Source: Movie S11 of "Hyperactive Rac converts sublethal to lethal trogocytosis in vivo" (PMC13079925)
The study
The authors express a constitutively active Rac (RacG12V) in a few somatic cells of the fly egg chamber and examine how those cells interact with their neighbours. An egg chamber holds 16 linked germ cells (15 nurse cells and one oocyte) surrounded by follicle cells. Border cells are 4 to 8 follicle cells that form at the anterior end and normally migrate between the nurse cells during stage 9.

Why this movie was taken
It is the RacG12V condition, with no drug added, in a set that also includes a control (UAS-LacZ) and drug-treated RacG12V egg chambers. slboGal4 drives UAS-RacG12V in border cells, and also in a small subset of posterior follicle cells at mid stage 9. Green: slbo4XPH-EGFP, border cell membranes. Magenta: UbiHisRFP, histone in nuclei. Grey: DIC overlay. Single panel, single z-slices every 5 min; the printed clock runs from 0 to 150 min. Scale bar 20 µm.

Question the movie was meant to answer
What happens, if anything, to the egg chamber's size and shape and to its nuclei over time when border cells express RacG12V?

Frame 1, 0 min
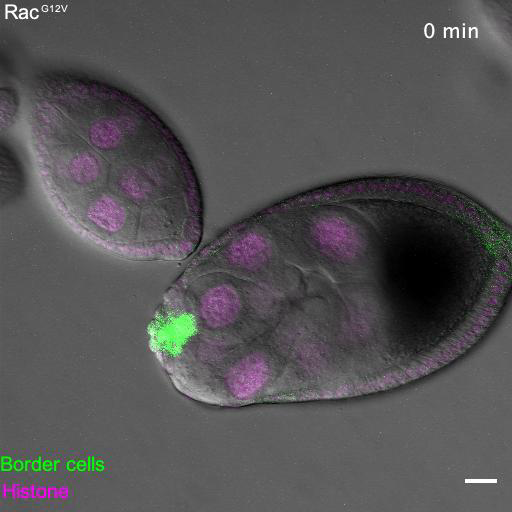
Two egg chambers at different ages are in view, and the older one carries the experiment. In it, nurse cells with large polyploid nuclei supply the yolk-filled, light-blocking oocyte at the posterior through cytoplasmic bridges, while a follicular epithelium encloses the germline. During stage 9, border cells normally leave the anterior tip and squeeze between nurse cells to the oocyte, using Rac-driven protrusions balanced by adhesion to the nurse cells. RacG12V, locked in the GTP-bound state, removes the normal on-off control of Rac in these few cells; the test is whether their neighbours, and the whole chamber, suffer.

The border cells still sit at the anterior tip as a compact, slbo-marked cluster. The oocyte already fills roughly the posterior 40% and columnar follicle cells cover it, suggesting late stage 9 or nearby, so migration is probably delayed or blocked. Weaker signal in posterior follicle cells marks the second slbo domain. Nurse cell nuclei in focus are rounded with histone confined inside them, so the germline looks largely intact, though the anterior margin around the border cells is uneven, perhaps an early defect. The younger chamber has no evident slbo signal and offers a useful internal comparison for general culture or imaging damage.

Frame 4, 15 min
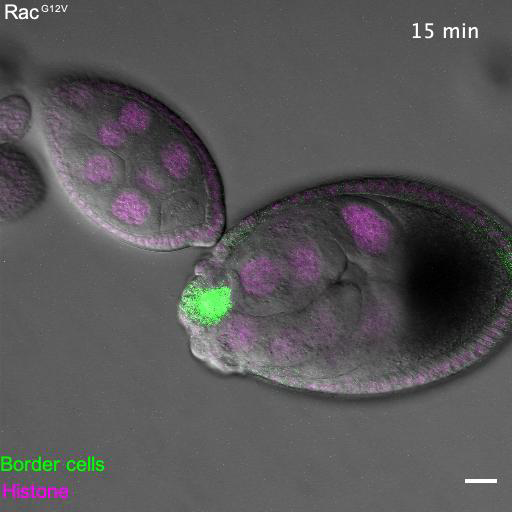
The anterior nurse cell compartment is beginning to buckle and shorten near the RacG12V border cells: the gap from the cluster to the oocyte falls from about 118 to 108 µm. The shoulder beside the cluster draws inward and wrinkles in steps over these 15 minutes, and rounded lumps now flank the border cells. This supports the earlier suspicion of an anterior defect. The chamber widens by about 3% meanwhile, so the germline is partly rounding up, and one plane cannot show that it has lost volume. Part of the whole chamber's shift is drift, shared with the younger neighbour, and its posterior end leaves the field.

The border cells stay at the tip without entering the germline. Persistent Rac activity could drive actin-rich protrusions that pull on or nibble nurse cells; in a companion movie with labelled nurse cell membranes, RacG12V border cells hold nurse cell fragments, but no engulfed material is resolved here. Contraction of the overlying follicle cells, or leakage, could also explain the buckling.

Histone remains confined in the nurse cell nuclei. The fading of some and appearance of others probably reflects a focus shift, since the younger chamber's nuclei change likewise while its outline stays smooth.

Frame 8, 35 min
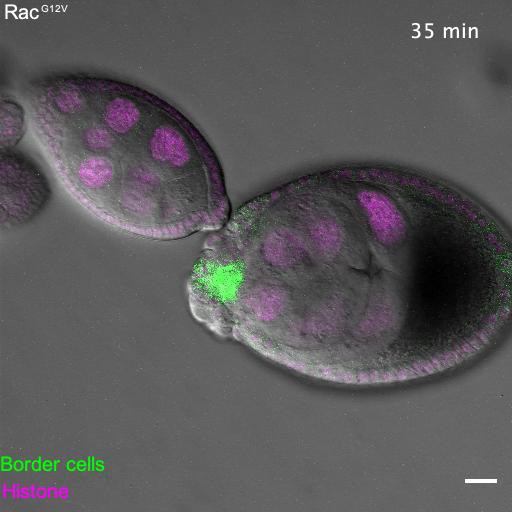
The anterior end keeps collapsing inward, and the RacG12V border cells now sit in a puckered cap set off from the nurse cells. The lumpy shoulder beside them retracts until a sharp notch separates it from the smooth epithelium behind. Weakly slbo-marked follicle cells bunch up at the opposite shoulder, so contraction or crumpling of the anterior epithelium probably contributes.

The nurse cell compartment is shortening more slowly than at first, from about 108 to 101 µm between border cells and oocyte, and its front nuclei move closer to the oocyte. The chamber has become roughly 5% wider than at the start, so the germline is rounding up as its front is pushed or pulled back. That widening offsets much of the shortening, and a loss of volume is not established. The border cells become more angular and briefly extend a lobe toward a neighbouring nurse cell, consistent with Rac-driven protrusion, but no engulfed germline is resolved.

Histone stays inside the nurse cell nuclei. The nucleus beside the oocyte has lengthened and narrowed, from about 32 by 24 to 39 by 22 µm, perhaps squeezed, and some nurse cell boundaries blur, which could be focal. The younger chamber stays smooth, arguing against general culture damage.

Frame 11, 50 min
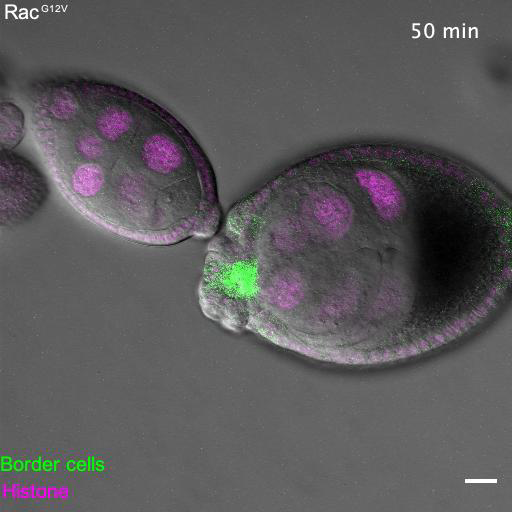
The anterior collapse continues, more slowly than before, and now separates the chamber into a crumpled follicular cap and a compact germline mass. The nurse cells facing the cap form a smoother, rounded front, and their foremost nuclei again move closer to the oocyte. Weakly slbo-marked follicle cells opposite the notch gather into a distinct bulge, so the anterior epithelium is puckering on both sides of the border cells. The RacG12V border cells keep pace with the retreating germline front but do not invade it, which suggests they remain attached to the nurse cells, whether pulling on them or following passively. No engulfed germline is visible.

The nurse cell nucleus beside the oocyte tapers further to a point, strengthening the idea that crowding or cortical tension is deforming it. Its histone stays confined, so there is no sign of nuclear rupture; the enlarging and fading of other nuclei probably reflect focus. The chamber's width holds, and the younger chamber remains smooth, so the damage still looks local.

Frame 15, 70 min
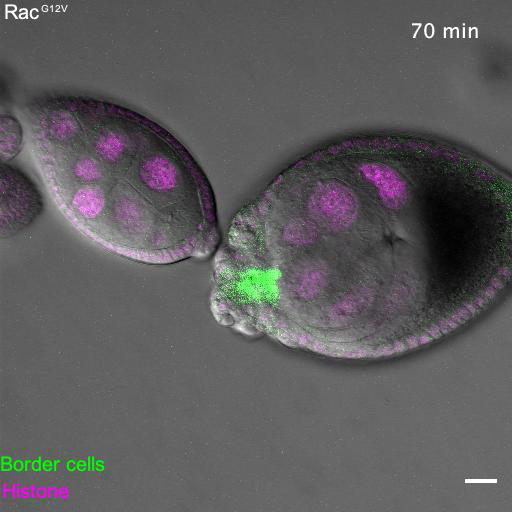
The germline keeps pulling back from the anterior tip at a steady, slow pace: its front draws nearer the oocyte while the chamber's width barely changes, so the shortening is still along the long axis. The RacG12V border cells advance with that front and stretch toward it, their germline-facing edge flaring into blunt corners. This suggests spreading or adhesion along nurse cell surfaces, but not migration between them, and no engulfed germline is resolved.

Behind the front, the follicular cap grows longer and lumpier, and crumpling now spreads back along both flanks as cells round up, as expected if the epithelium is losing its germline support. Near the oocyte, a star-shaped crease sharpens where nurse cells probably meet, perhaps because they are being compacted, though tilt could reveal it.

Histone remains confined. The nucleus beside the oocyte is blunter and bent but still drawn out, about 38 by 21 µm against 32 by 24 µm at the start, so its deformation has lasted even though the sharp point has not. The younger chamber stays smooth.

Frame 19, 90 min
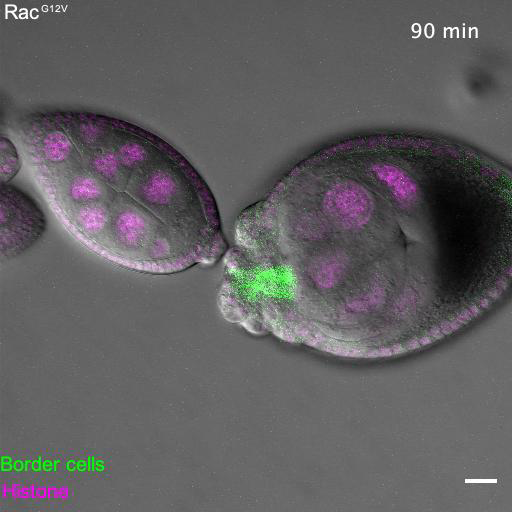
The anterior collapse has slowed. Most of the older chamber's movement in these 20 minutes is shared by the germline and oocyte, so the nurse cell compartment shortens by only a few micrometres at most and the chamber's width still holds. The RacG12V border cells are now stretched along the chamber's axis: their leading face travels with the germline front while their rear lags with the follicular cap. This suggests they are attached at both ends and under tension, although Rac-driven spreading could give the same shape. They neither enter the germline nor visibly engulf it.

In the cap, follicle cells bulge into rounder lobes on both sides of the cluster, as expected of an epithelium losing its support. One posterior nurse cell nucleus looks bent, and the one beside the oocyte is now a thinner wedge, but histone stays confined. The crease near the oocyte persists as a sharp, wedge-like junction, so a real strain or gap where nurse cells meet remains possible. Nuclei in the younger chamber also appear and fade with focus, yet its epithelium stays smooth.

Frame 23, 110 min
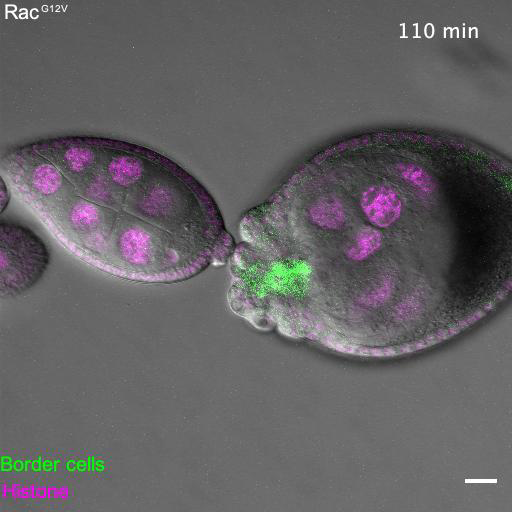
The main change is now inside the germline: two anterior-to-middle nurse cell nuclei converge until they nearly touch, and chromatin in both begins to clump. Their centres close from roughly 44 to 27 µm, and both shift toward the oocyte faster than the border cells do. Separate nurse cells normally keep their nuclei apart, so the partition between them may be collapsing or failing, though tilt could bring the two together.

In the larger nucleus, histone becomes brighter and clumped around clear gaps as its profile shrinks. This could be early nurse cell death. Nuclei in the younger chamber also brighten, but their histone stays more even, so refocusing alone is a weaker explanation. The nucleus beside the oocyte shrinks to a small, streaky wedge, which may be the same process or its exit from the plane. Histone stays confined.

The nurse cell compartment's length and width hold, so collapse has nearly stalled, while the follicular cap lengthens slightly. RacG12V border cells remain stretched between cap and germline, without visible engulfment. The crease near the oocyte disappears between 95 and 100 min, just as the nuclei begin to shift, so nurse cell boundaries there may have moved or given way, unless the plane changed.

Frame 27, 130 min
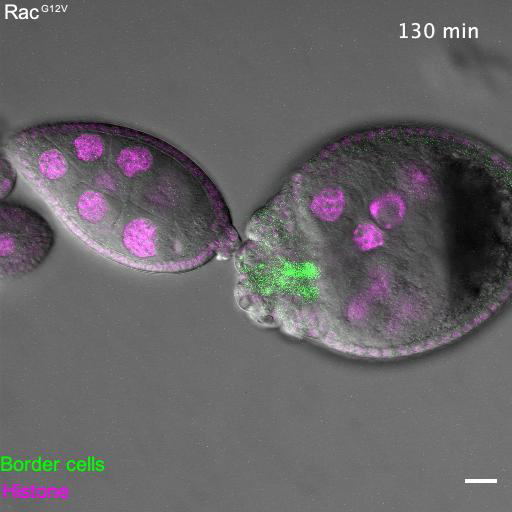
Nurse cell death now looks likely, and the oocyte is failing too. In the larger of the two converging nuclei, chromatin passes from coarse clumps to a one-sided crescent, then to a rim around an empty-looking centre, while the profile shrinks. This ordered redistribution resembles the chromatin margination of early apoptosis. A large nucleolus coming into the plane could also exclude histone, but no younger-chamber nucleus forms such a rim. The adjoining nucleus rounds up and brightens as the two centres close to about 22 µm, and the foremost nurse cell nucleus sharpens into a coarser texture. Histone remains within nuclear outlines.

From about 120 min the yolk-filled oocyte loses its smooth border with the follicle cells: its posterior and lateral margins turn ragged, with clear pockets between the yolk and the epithelium. This suggests breakdown or withdrawal of the oocyte cortex, on the side where the second slbo-marked follicle cells sit, although whether they cause it is unknown.

The nurse cell compartment starts to shorten again, from about 89 to 81 µm between border cells and oocyte, as the oocyte's front and the border cells approach each other and the chamber widens by about 3%. The RacG12V border cells do not enter the germline; their germline-facing edge becomes two-pronged.

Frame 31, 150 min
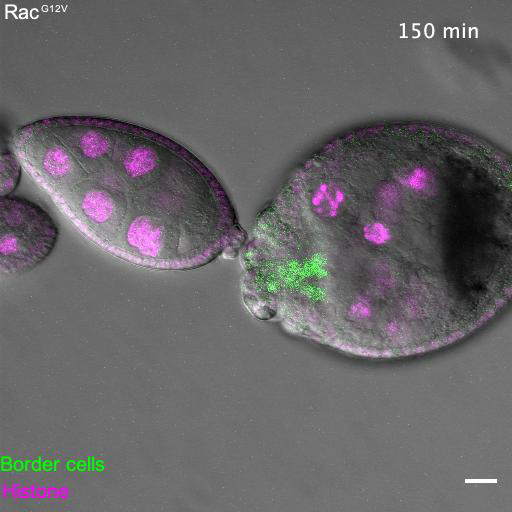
Nuclear breakdown now spreads through the nurse cells, strengthening the case for germline death. In the foremost nucleus, nearest the border cells, histone first resolves into a coarse network and then, over the last 10 minutes, into bright beads around clear gaps. This stepwise change suggests chromatin condensation more than refocusing. The nucleus next to the rimmed one shrinks and brightens into a compact body, and the one beside the oocyte condenses into a bright clump. The rimmed nucleus itself fades to a blur, so its fate is unknown: it may have left the plane or lost histone. The two nuclei no longer converge, which weakens my idea of a failing partition between them.

The oocyte's posterior margin stays ragged, with clear pockets against the follicle cells. The nurse cell compartment keeps shortening, from about 81 to 73 µm, as the yolk edge moves forward and the border cells move back, and the chamber grows rounder and slightly wider. The RacG12V border cells splay against the germline without entering or visibly engulfing it. Nuclei in the younger chamber keep their texture, arguing against general culture damage. A few Rac-hyperactive cells therefore appear to harm the germline, though contact, tension and partial engulfment remain unresolved as causes.

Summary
Nurse cells supply the oocyte through cytoplasmic bridges, enclosed by a follicular epithelium. Border cells normally migrate through this germline using regulated Rac. Here RacG12V-expressing border cells never invade it.

The anterior margin is already uneven at 0 min. By 35 min it has collapsed into a puckered follicular cap behind a notch. The distance from border cells to oocyte falls fastest in the first 20 minutes, then slowly until about 90 min, pauses, and falls again after about 120 min. Border cells follow the germline front, stretched between it and the cap, consistent with attachment at both ends.

Nuclear change comes later. By 105 to 110 min histone clumps in two middle nurse cell nuclei; by 130 min one has a rim. By 150 min the foremost nucleus is beaded and another is compact and bright. From about 120 min the oocyte's posterior margin also turns ragged. Together these probably report germline death. The younger chamber stays smooth with more even nuclei, arguing against general culture damage. A plausible sequence is epithelial and germline distortion, then death of nurse cells and oocyte, but the movie does not show the causal steps.

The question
This movie answers partly. The nurse cell compartment shortens from about 118 to 89 µm by 90 min and to 73 µm by 150 min, nearly 40% in all, while its anterior end crumples. The chamber widens by about 15%, becoming blunter and rounder, so widening offsets much of the shortening. Total size cannot be measured because the posterior end leaves the field, and one plane cannot give volume.

Several nurse cell nuclei condense or fragment their chromatin (110, 130 and 150 min), although focus changes make counting unreliable. There is no death marker here. In the companion LacZ chamber, followed equally long, border cells migrate, the outline stays smooth and chromatin stays even, which supports attributing the changes to RacG12V, with one chamber per condition.

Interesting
1. Shape change precedes obvious chromatin change by over an hour. In the companion RacG12V chamber given the caspase inhibitor Q-VD, the anterior still pinches and nuclei deform, but chromatin does not condense. Distortion therefore probably does not need caspases, whereas condensation does; contraction of the epithelium, pulling or nibbling could drive it. The order is fairly secure, the cause unknown. Volume imaging with a germline membrane label and a caspase reporter could test it.

2. Middle nuclei change clearly before the foremost one, nearest the border cells, and the oocyte's posterior margin fails before that nucleus beads. In a companion RacG12V movie, nuclei near the oocyte lose their permeability barrier first and the loss spreads forward. Posterior slbo-expressing follicle cells might therefore start the death, which could travel through the cytoplasmic bridges. Starvation-induced death at mid-oogenesis is instead synchronous (PMC8228772). Confidence is moderate for the order, low for the cause. Restricting RacG12V to anterior or posterior cells would help.

3. Weak slbo-marked signal appears in anterior follicle cells from about 10 min and strengthens as they crumple, and the border cell signal dims by roughly a third. Cap cells may also express RacG12V, making their crumpling partly autonomous. The signal holds in the Q-VD chamber, so bleaching alone is a weaker explanation for the dimming than spreading, focus or border cell decline. Confidence is low to moderate. Tagged RacG12V, mosaic clones and a viability dye could separate these.

